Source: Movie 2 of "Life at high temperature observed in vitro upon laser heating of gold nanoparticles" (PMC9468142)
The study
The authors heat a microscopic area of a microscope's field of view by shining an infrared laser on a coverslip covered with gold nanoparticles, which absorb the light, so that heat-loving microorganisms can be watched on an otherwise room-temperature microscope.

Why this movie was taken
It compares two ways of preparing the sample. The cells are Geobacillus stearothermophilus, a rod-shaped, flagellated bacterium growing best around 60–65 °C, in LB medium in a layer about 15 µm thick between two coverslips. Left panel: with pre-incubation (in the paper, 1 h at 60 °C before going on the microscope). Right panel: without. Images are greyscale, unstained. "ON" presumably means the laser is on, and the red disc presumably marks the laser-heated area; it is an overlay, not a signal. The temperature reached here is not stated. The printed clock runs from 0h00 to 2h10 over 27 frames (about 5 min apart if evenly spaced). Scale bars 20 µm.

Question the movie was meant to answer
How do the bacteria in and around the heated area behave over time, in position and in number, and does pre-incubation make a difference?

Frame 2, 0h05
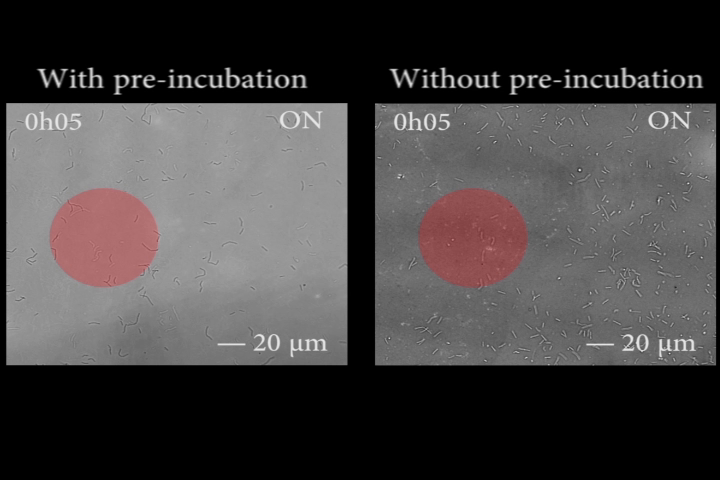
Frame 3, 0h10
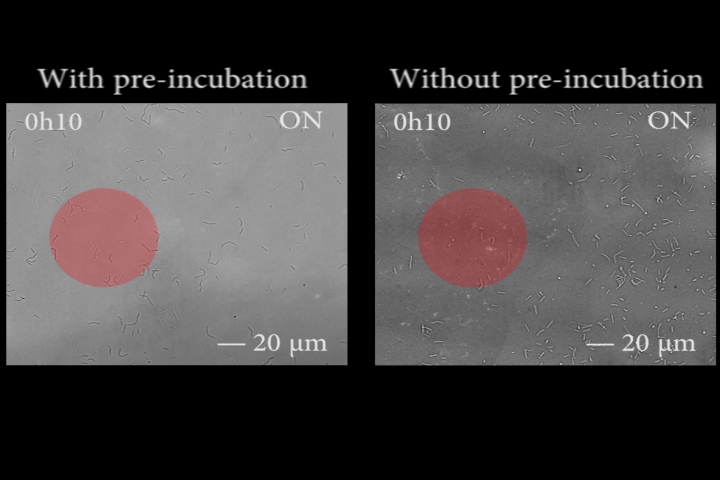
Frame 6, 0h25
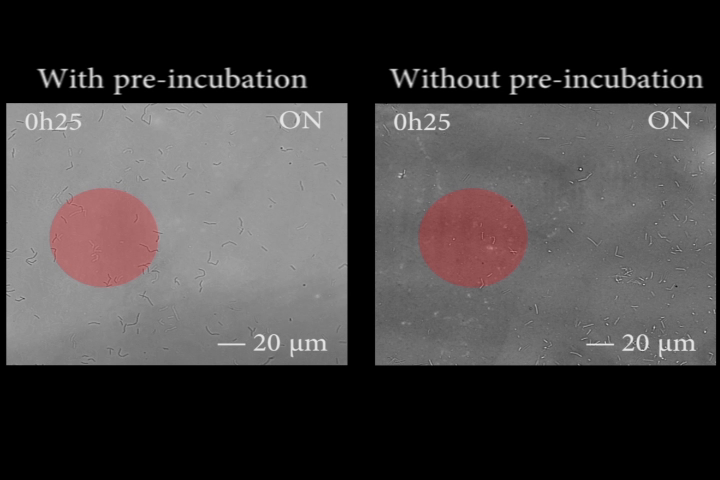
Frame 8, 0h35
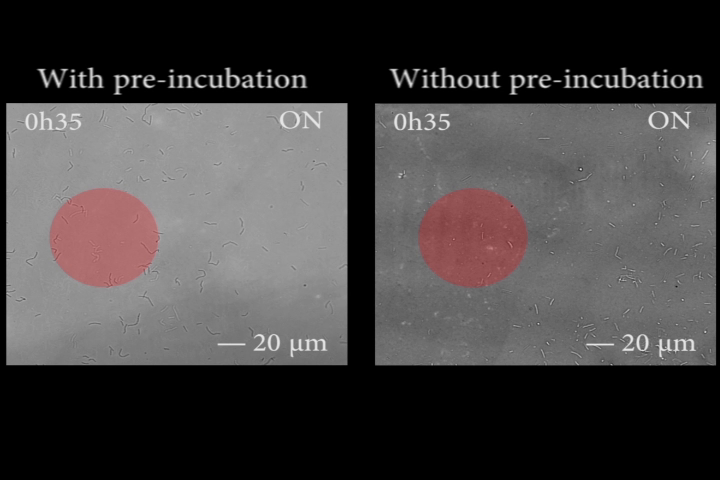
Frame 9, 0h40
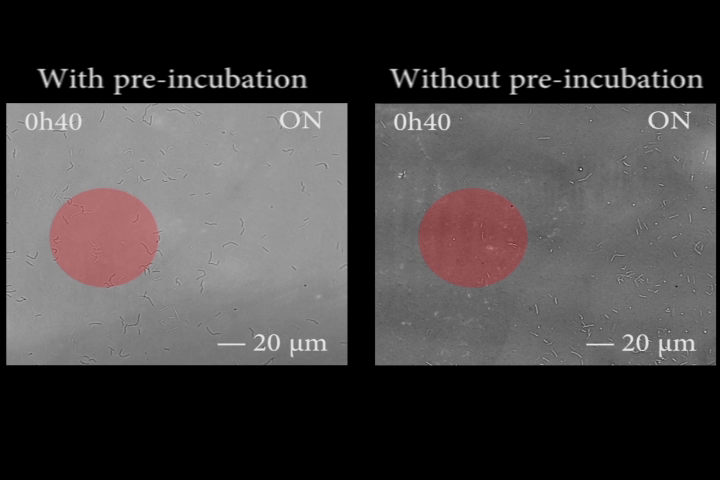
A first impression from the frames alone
Possible lag of more than half an hour before cold cells start elongating. Seen and measured in the notes: the rod below the disc stays at about 5–6 µm until 0h35, then is nearly 10 µm at 0h50, 14 µm at 1h15 and 23 µm at 1h30. The rod above also stays a short faint object for most of the first hour. Pre-incubated rods in the warmth had already gained some length by 0h25. Established: bacteria shifted to growth conditions show a lag while they rebuild their growth machinery. Inference: pre-incubation may remove a lag as well as promote retention, which the summary underplayed. The early rod is faint, and its tilt could hide length.

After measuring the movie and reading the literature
Unwarmed heat-loving bacteria wait before growing, as reported
In the one rod that could be measured throughout (1 of 5 held near the heated disc without prior warming), length stayed flat for about 20–25 minutes of laser heating and then doubled about every half hour, in line with the start-up delay of about 40 minutes that the source paper reports.

The claim is that bacteria put cold under the laser wait more than half an hour before lengthening, and that an hour at 60 °C beforehand removes the wait. Three tests could not be run: matched temperature, a second recording without pre-incubation, and finer time steps.

What is seen rests on few cells. Of five held rods inspected beside the disc without pre-incubation, one gives a readable onset. It measures 5.4–6.0 µm while in focus from 0h05 to 0h20, about 7.3 µm at 0h35, 9.3 at 0h50 and 24.5 at 1h30. A lag followed by doubling in about 32 minutes fits much better than one steady rate. The bend is at about 0h27, or 0h31 without the blurred frames, so 22–26 minutes after the first heated frame; its 95% range is wide, from the start of heating to about 0h40. 'More than half an hour' is possible but not shown. The rod above the disc is consistent with a lag, but it goes out of focus and has no readable onset. A small third rod is visibly longer only from about 1h10, and two rods just inside the edge never elongate by 1h20. Those two speak against calling the lag general in this movie.

With pre-incubation, none of three traced objects needs a lag. Two lengthen by about 1% per minute from the start and one by less than half that. The contrast is right in direction but is not temperature-matched. The unincubated rod later grows faster than all three, which argues against it simply sitting in a colder place. A focus change between 0h20 and 0h25 falls close to the fitted onset and weakens its timing.

The best reading is an ordinary lag phase after a shift to growth temperature. Its cause, such as rebuilding growth machinery, is untested.

It is not new. The paper says growth without pre-incubation is delayed by about 40 minutes and starts at once with it. This movie's own legend says the same, and the supplement gives about 45 minutes near the coverslip hole. The figures showing laser-heated growth of this bacterium were viewed and do not plot a lag comparison. A lag after temperature shifts is known elsewhere, for example in chilled E. coli. All that is added is one rod's length trace, made after the paper's text had been read.

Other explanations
These can overlap, so they do not sum to 100%.
1. Defocus or tilt hides early length: about 10% as the whole explanation. Against: in focus and 5.4–6.0 µm in frames 2–5; dropping frames 6–9 moves the hinge only to 0h31. For: frames 6–10 are fringed and the focus change at 0h20–0h25 lies near the fitted onset.
2. Unequal or changing local temperature: about 20% as a contributor. For: no isotherms here; growth depends steeply on temperature (Fig. 4); two held rods just inside the edge never elongate; the rod drifts until 0h25. Against as the whole account: the unincubated rod later doubles in 32 min, faster than the pre-incubated ones (53, 73, 182 min).
3. A different rod took its place early: 5–10%. For: it moves and rotates between 0h05 and 0h25. Against: continuous position from 0h30.
4. Oxygen or nutrients arriving late: about 5%. The paper finds no growth without the coverslip hole; oxygen was not measured here.
5. Constant-rate growth without lag: under 5% for this rod (AICc difference 26.5).

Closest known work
PMC9468142 (opened): the source itself; same organism, movie, lag and contrast. What it lacks is a single-cell length trace; that is all that is left as new, from one rod. PMC4057180 (opened): E. coli shows a lag of 0.23–0.59 generation times after an abrupt temperature downshift; same kind of event, but opposite direction, mesophile, bulk optical density. PMC6978421 (abstract only): single-cell lag before fast pole growth in mycobacteria, not a temperature response. PMC13155453 (abstract only): regrowth lag after antibiotic removal.

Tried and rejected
Automated cell-edge area inside, around and far from the disc: dominated in the right panel by a drop at 0h25 with a focus change and by refocusing near 1h35, so it neither supports nor refutes the lag. Single growth rate for the lower rod: rejected. Upper rod as a second onset: unreadable. Small third rod and two non-growing rods: judged by eye only. Movie 1 rim growth: not traced because isotherms cross the cells. The paper's text was read before tracing, so the traces were not blind to the 40-min figure.

